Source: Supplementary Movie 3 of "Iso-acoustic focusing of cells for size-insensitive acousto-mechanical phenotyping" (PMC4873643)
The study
The authors develop a microfluidic method to analyse single suspended cells by their acoustic properties. A sound field across a channel exerts a force on each cell that depends on how the cell's density and compressibility differ from those of the surrounding liquid. Iodixanol is added to the medium to raise its acoustic impedance.

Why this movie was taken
It is one of a set in which cells are placed in uniform media of different iodixanol concentration. Here murine BA-F3 pro B cells are in 25% iodixanol. Flow was stopped and a half-wavelength resonant sound field, oriented across the channel width, was switched on (actuator 2.45 V peak-to-peak). Single grey-scale panel; cells appear bright on dark, probably by fluorescence (the dye for this experiment is not stated). The channel is 375 µm wide; it appears to run vertically, as the slightly lighter band between dark margins. 30 frames at 3 per second, about 10 s, starting immediately after sound onset. No scale bar or clock.

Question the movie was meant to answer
How, if at all, do the cells move in the sound field in this medium?

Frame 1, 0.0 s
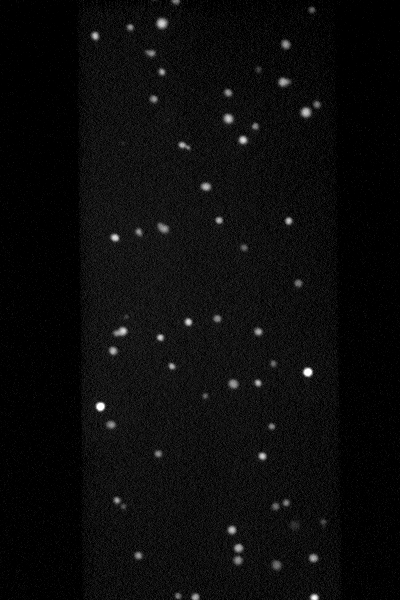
The system is a suspension of BA-F3 cells, a mouse pro-B line that grows unattached, so each cell's round body can drift freely in the liquid. Its effective density and compressibility come from its water, protein, membranes and nucleus, which is large in lymphoid precursors. In a half-wavelength field, pressure swings least along the channel's midline and most at its walls. Cells with higher effective acoustic impedance than the medium are pushed to the midline, those with lower impedance to the walls, and matched cells feel almost no force. In ordinary culture medium, most mammalian cells focus at the midline. Iodixanol raises the medium's impedance (PMC11021555), and being a large non-ionic molecule it probably stays outside the cells, so 25% tests whether that contrast is cancelled or reversed.

The roughly sixty cells have not yet responded: they are scattered across the channel width, with no midline file or wall bands. Scaled to the channel, most are about 8–13 µm across, and nearly all are equally sharp, so they probably share one depth. A few paired or lobed bodies could be dividing cells, doublets or cells with fragments. The wide brightness range probably reflects dye uptake, cell size or depth of focus, and does not by itself report acoustic properties.

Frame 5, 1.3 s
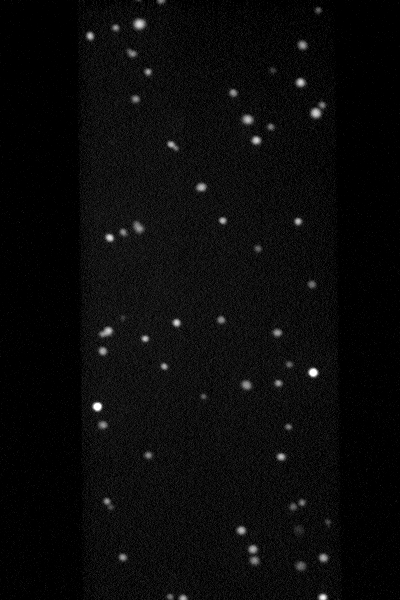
The BA-F3 cells are moving from the midline toward both walls, most likely because their effective acoustic impedance is lower than that of 25% iodixanol, the reverse of the midline focusing they show in the companion movie in 10% iodixanol. Direction alone does not yet prove this: in the 20% companion, where contrast is close to zero, most cells also start outward, carried by streaming liquid, before turning back. Cells here move outward almost straight across the channel, so residual flow is weak at their depth. At up to about 70 µm/s, this is passive transport, far too fast for crawling.

The cells do not move until 0.7 s, then shift slightly by 1.0 s and quickly by 1.3 s; both companions show the same delay, so it belongs to the onset of the field rather than to the cells. Cells between midline and wall travel farthest, as expected where the acoustic force peaks.

Two neighbours starting equally far from the midline differ: the larger moves about 29 µm, the smaller about 8. Force grows with volume faster than drag does, but the gap probably also reflects differences in density, compressibility or depth. Some lobed bodies turn as they migrate, probably because their parts experience unequal force or drag.

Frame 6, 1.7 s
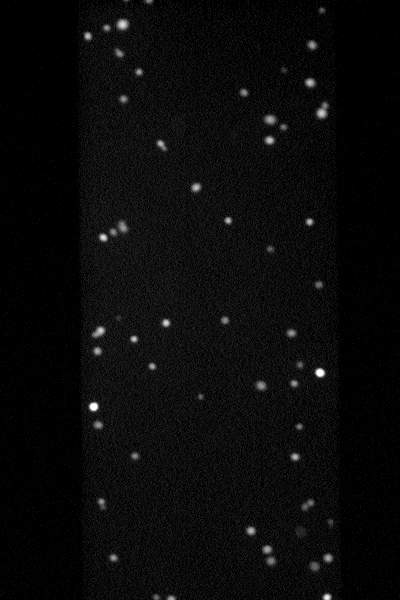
The BA-F3 cells continue outward toward both walls, without any reversal, so their effective acoustic impedance still appears lower than the medium's. The fastest, a large and slightly elongated cell between midline and wall, covers about 33 µm, near 100 µm/s. Many cells at similar distances cover 15–22 µm. Those beside the midline or already near a wall move only a few micrometres, as expected where the acoustic force falls toward zero; drag from the wall probably adds to the slowing.

Differences between cells also reorder them: the fastest cell started behind a neighbour and is now level with it. Several cells near the walls draw together as trailing cells catch up with slower ones ahead, so proximity alone does not show adhesion.

One very faint, diffuse cell moves only about 3 µm outward while others at its distance move much farther. It also drifts along the channel at about 6 µm/s, roughly ten times faster than the sharp cells, and has done so since the start. It is therefore probably at another depth, nearer mid-height, where residual flow is faster and any streaming may oppose the outward force. It could instead be a leaky, dying cell whose impedance nearly matches because iodixanol has entered.

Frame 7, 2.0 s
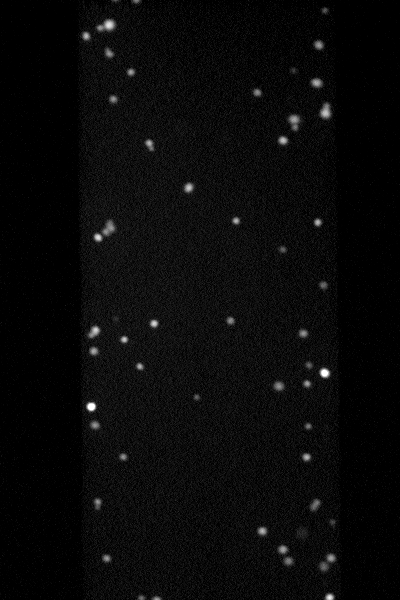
The BA-F3 cells keep migrating to both walls, so the medium still has the higher effective impedance, and differences in cell mobility now bring neighbours together. The large cell singled out earlier moves about 35 µm (roughly 105 µm/s) while the small cell ahead moves about 17 µm, so the two now lie side by side, apparently touching. Similar catch-ups occur near both walls. Their separation along the channel hardly changes, so unequal outward speed explains the encounter better than strong attraction, though short-range acoustic or hydrodynamic interactions may contribute.

Cells nearest the midline are leaving it, covering about 6–12 µm, as expected when the midline is an unstable position and force grows with distance from it. Cells near the walls still slow down.

The very faint, diffuse cell again moves only about 2 µm, yet another dim, small cell moves about 14 µm, so dimness alone does not predict weak response.

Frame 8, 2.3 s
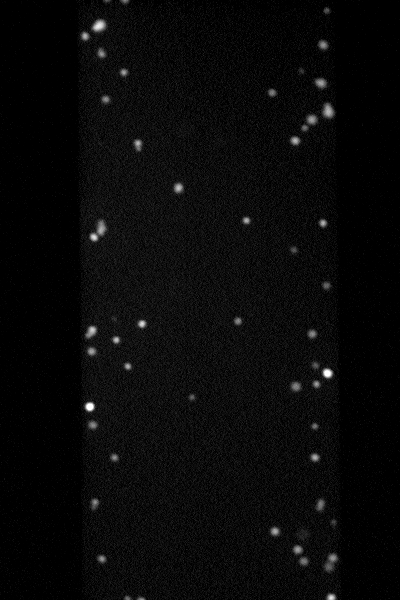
The BA-F3 cells are still being driven outward, and contact between them proves temporary. The large cell that had drawn level with its small neighbour moves another 25 µm or so while the small one moves about 14, and a dark gap now separates them. They had therefore not adhered, and any short-range attraction was too weak to hold them against their different acoustic mobilities. The large cell has slowed from about 105 to 75 µm/s, as expected where the force falls toward the wall.

Cells that started near the midline are speeding up, now covering about 8–15 µm, because each step outward carries them into stronger force. Those nearest the walls move only 2–5 µm, so both wall bands are filling from behind. Near one wall, a large cell has overtaken a smaller one and their outlines merge, which could be overlap at different depths.

Not everything moves outward. The very faint, diffuse cell gains only about 2 µm while still drifting along the channel, and two barely detectable bodies, one on each side of the midline, each move about 5 µm inward. Liquid streaming inward at their depth would explain this, and bodies with impedance above the medium's would do the same.

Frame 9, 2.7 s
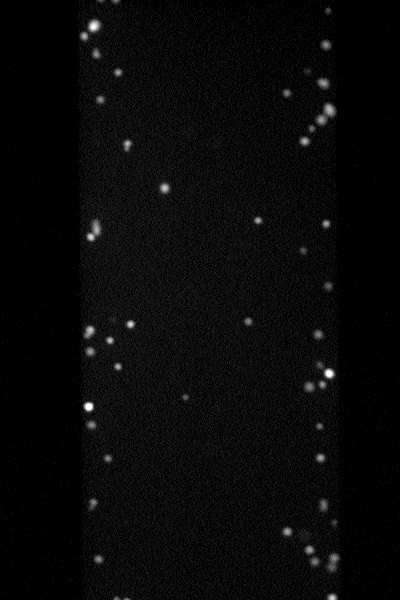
The BA-F3 cells have now vacated the channel core: none of the readily visible cells remains within about 35 µm of the midline. The last stragglers are in the strong part of the field, where speed depends on the cell as well as its position. Two cells starting roughly equally far from the midline, on opposite sides, cover about 20 and 16 µm. The larger is faster, consistent with force growing faster than drag with size, though differing density or compressibility could contribute. The cell nearest the midline, which is small, moves only about 10 µm.

The large cell followed earlier slows again, to about 45 µm/s, and closes on a bigger body almost stalled near the wall, so wall clusters are probably built by traffic piling up rather than by adhesion. Its former small neighbour drops further behind.

The very faint, diffuse cell again moves only about 2 µm outward, and a second very faint body near the opposite wall barely shifts, so weak response is not unique to one object. The two barely detectable bodies in the core keep converging on the midline, each by about 4 µm, against the traffic of cells. Opposed motion at two levels suits recirculating liquid, in which weakly responding objects follow the flow.

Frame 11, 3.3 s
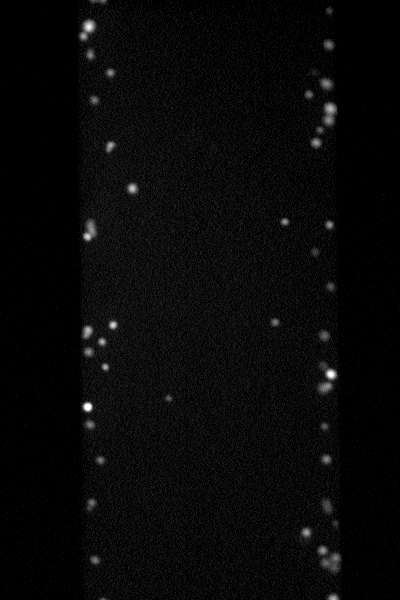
The BA-F3 cells are completing their outward clearance, with no readily visible cell now within about 60 µm of the midline. The last four stragglers are crossing the region of strongest force: the largest moves about 47 µm at a steady 70 µm/s, and two smaller ones opposite move about 39 µm each. The small dim cell nearest the midline covers only about 24 µm and is still speeding up. Its lag owes much to a start in weak force, but at the same distance from the midline it reaches only about 40 µm/s against about 60 for the large one, so its acoustic mobility is also lower.

Cells near both walls move just a few micrometres. The large cell followed earlier has slowed to roughly 15 µm/s and now touches the bigger body ahead, as traffic pile-up predicts.

On each side, a brighter cell catches up with a nearly stationary, very faint body, and their images overlap without clear sideways deflection. This suggests they lie at different depths. One faint body keeps drifting along the channel at several micrometres per second, so strong drag near the floor or roof is unlikely to be what holds it back; opposing streaming or nearly matched impedance fits better. The two faint bodies in the core have closed to within about 25 and 10 µm of the midline.

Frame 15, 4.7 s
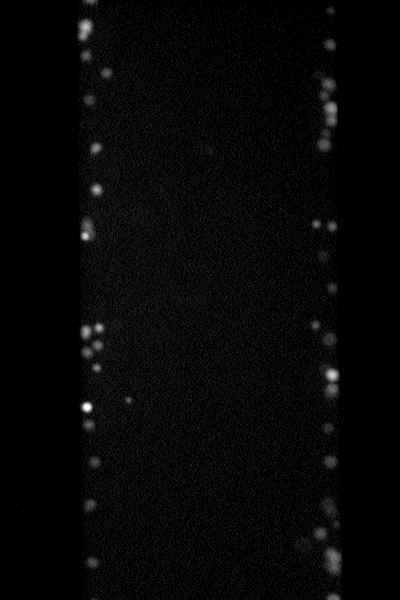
The BA-F3 cells nearly finish clearing the channel as the last large stragglers join the wall bands; only the small dim cell is still clearly under way, about two-thirds of the way from midline to wall. The large straggler slows from about 60 to 20 µm/s on approach. Two small ones opposite draw almost level although one started about 17 µm behind: leaders enter weaker force first, so arrival compresses differences between cells. The small dim cell levels off at 40–48 µm/s where force should peak, against about 70 for the large straggler, confirming its lower mobility.

The two overlapped faint bodies stay behind as brighter cells move on, and both have turned back, moving about 5–8 µm toward the midline. The two core bodies have met at the midline. Four weak responders moving inward from both sides favour recirculating liquid at their depth.

Many near-wall cells become broader and dimmer, but the total light from isolated ones hardly falls, so they are leaving focus rather than bleaching. The brightest cell seems unchanged partly because its image is saturated. A depth change through streaming is likely, with buoyancy in dense iodixanol as an alternative. Several cells also creep 2–5 µm along the channel, suggesting weak residual flow.

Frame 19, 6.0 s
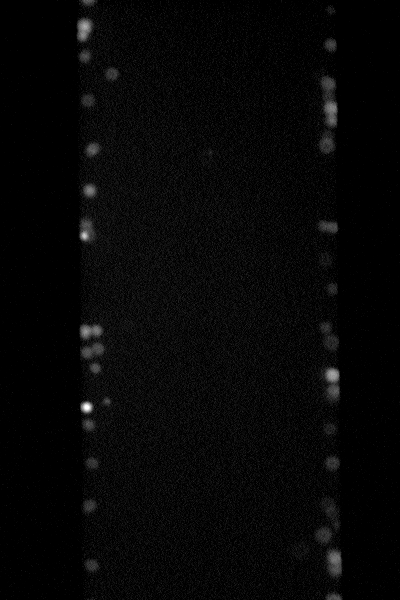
The system passes from acoustic transport into near-steady retention of BA-F3 cells beside the walls, and weaker motions now show. The small dim cell covers another 31 µm, slowing from about 32 to 14 µm/s as the outward force fades. Of the two small stragglers opposite, one closes on a neighbour and stalls in apparent contact, while the other, with no cell directly ahead, moves about 15 µm.

One near-wall cell instead drifts about 8 µm back toward the midline, speeding up as it broadens and dims. On the same side, the very faint body returns faster, by about 14 µm, and the faint one opposite also edges inward. Neighbours still move outward or stay put, so neither image shift nor a reversed field explains this. Acoustic streaming probably carries all three: recirculating liquid can outpull the weak near-wall force once a cell reaches a different depth. In the companion movie in 20% iodixanol, where contrast is close to zero, many cells make this whole loop, outward, out of focus and back to the midline. Iodixanol entering a damaged cell and raising its impedance is an alternative, but widespread defocusing favours fluid motion.

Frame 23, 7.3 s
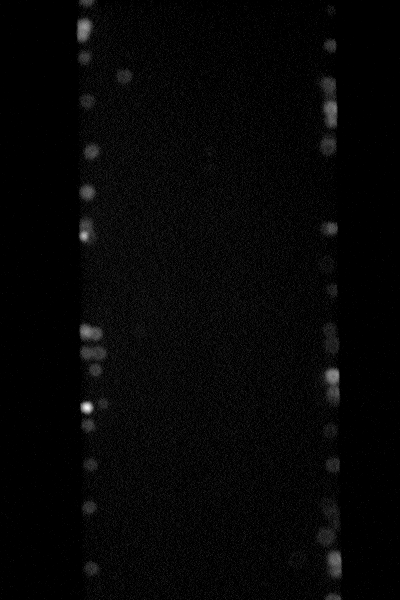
The sound field still holds most BA-F3 cells beside the walls, but one readily visible cell is now clearly escaping. It moves about 18 µm toward the midline, speeding up from roughly 11 to 17 µm/s, while its neighbours stay put. Streaming and a reversed force should both strengthen away from the wall, so the acceleration alone fits either recirculating liquid at a new depth or a cell whose impedance now exceeds the medium's.

The small dim straggler covers only about 5 µm outward as it broadens and dims beside the brightest cell. At the opposite wall, a trailing cell largely overlaps the one ahead, so those two probably lie at different depths rather than in contact.

The two very faint bodies flanking the channel also head inward, about 17 µm on the escaper's side and about 5 µm on the other, and they drift about 8–10 µm along the channel, against 0–3 µm for most cells. They thus lie in faster-moving liquid, probably nearer mid-height. The escaper has begun to drift along the channel too as it blurs, by about 3 µm, which suggests it is moving into that layer and favours streaming as its carrier.

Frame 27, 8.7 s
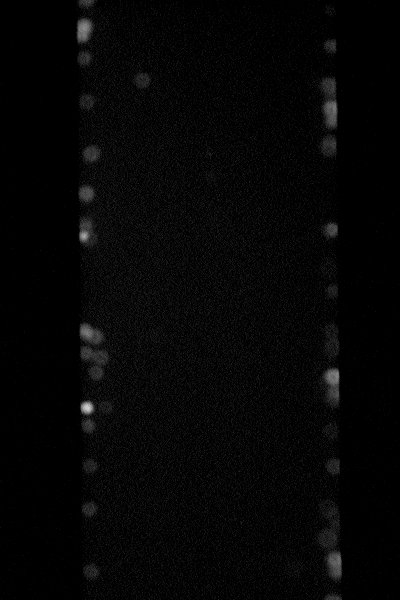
The system is now mostly at rest: the sound field still holds nearly all BA-F3 cells beside the walls, while the escaping cell crosses toward the midline. It covers about 26 µm and its speed levels off at roughly 18–22 µm/s as it reaches midway between wall and midline. A reversed force should peak there, but simple streaming has a similar profile, so the plateau by itself does not separate iodixanol entry from fluid motion. The very faint body on its side travels inward with it, about 18 µm at a steady 14 µm/s, and the faint one opposite creeps inward by a few micrometres, so return happens on both sides.

The small dim straggler beside the brightest cell creeps about 4 µm back inward while dimming further, so retention is not permanent for it either. It was the weakest responder among the stragglers, so a weak opposing flow could suffice.

Drift along the channel differs by position. The escaping cell and the outer members of wall pairs shift about 5–7 µm, but most wall-hugging cells only 0–3 µm, so two pairs pivot. A faint diffuse body at the midline drifts about 12 µm. This supports weak residual flow that is slower beside the walls.

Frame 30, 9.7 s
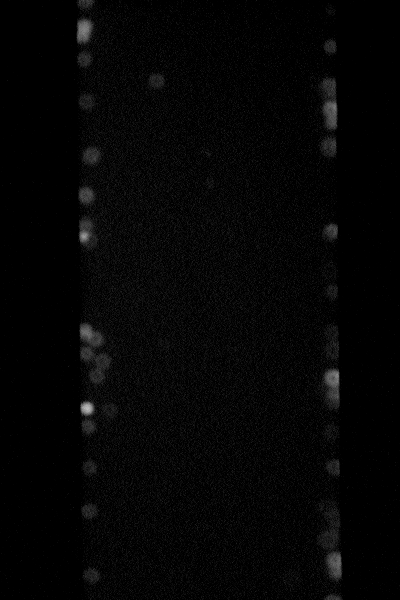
The sound field still retains nearly all BA-F3 cells beside the walls, but the small dim straggler beside the brightest cell is now slowly leaving. It moves about 5 µm inward, somewhat faster than its earlier return, and the exposed member of a nearby cluster creeps 1–2 µm the same way. The first escaper covers another 21 µm at a steady 21 µm/s, now past midway to the midline. Neither streaming nor a reversed force would slow much there, so its speed still does not separate the explanations. The very faint body on that side, moving 13 µm inward, is now as far from the midline as the escaper, and the faint one opposite has also come inward overall. Returns on both sides, all by blurred objects while neighbours stay put, favour streaming, but damaged cells admitting iodixanol remain possible.

The escaper drifts only about 1 µm along the channel while the faint midline body moves about 9, so a flow profile set by wall distance alone is incomplete; depth or streaming probably matters too.

Overall, in 25% iodixanol most of these cells have lower effective impedance than the medium: unlike the looping cells in 20%, they stay at the walls.

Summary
BA-F3 cells in a standing sound field are pushed according to how their effective density and compressibility differ from the medium's, and viscous drag limits their speed. At 0.0 s they were scattered across the channel. They did not move until 0.7 s, then travelled outward from the midline on both sides by 1.3 s, too fast for crawling. The fastest reached about 105 µm/s at 2.0 s. Cells sped up between midline and wall and slowed near the walls, as expected from a force that is weak at both places.

The core was empty of readily visible cells by 2.7 s, and all but the last stragglers were near the walls by 3.3–4.7 s. Unequal speeds made cells overtake, touch and sometimes separate, so contact alone did not show adhesion.

From about 3.3 s many cells broadened and dimmed with little initial loss of total light, so they were leaving focus. Most stayed beside the walls to 9.7 s, but one returned toward the midline and a second began to. Very faint, diffuse bodies on both sides also moved inward, some while the cells were still moving out.

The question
In 25% iodixanol, most BA-F3 cells move away from the midline and collect along both walls, so their effective acoustic impedance is lower than the medium's. The movie answers the direction clearly: movement is symmetric, begins at 0.7–1.3 s, is well developed at 2.0 s and nearly complete by 3.3–6.0 s. The companion movies complete the case. In 10% the same cells gather at the midline; in 20%, described as close to zero contrast, many go outward, blur and return, as liquid streaming would carry them. Lasting retention at the walls, more than outward motion itself, therefore marks the reversed contrast in 25%. How large the difference is remains only partly answered, since speed also depends on size, depth, sound energy, which varies with the actuator voltage used in each movie, and probably streaming. Late returns (from about 4.7 s) and weakly responding faint bodies are exceptions.

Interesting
Cells of one line differ in mobility. The small dim straggler peaked at 40–48 µm/s, a large one at about 70. Size probably contributes; cell-cycle stage or dry mass might too. I am confident of the difference, not its cause. Measure diameter, depth and DNA content alongside speed, or find each cell's zero-force iodixanol concentration.

One cell moved outward until about 4.3 s, stopped short of the wall, then returned at up to about 21 µm/s. It blurred before turning and began to drift along the channel, so it probably changed depth and was carried by streaming; the loops in 20% iodixanol strengthen this. Iodixanol entering a damaged membrane is less likely but not excluded. Add tracer beads, track depth and use a viability dye.

Very faint bodies responded weakly: two moved outward by less than 20 µm and then returned, and two converged on the midline while the cells were leaving it. Some drifted along the channel at 7–10 µm/s, against about 1 µm/s for most cells, so they probably lay nearer mid-height, where streaming and residual flow carried them. They could be small or leaky cells or debris; my confidence in their identity is low. Stain with propidium iodide and annexin V, and compare mobility with deliberately permeabilised cells.

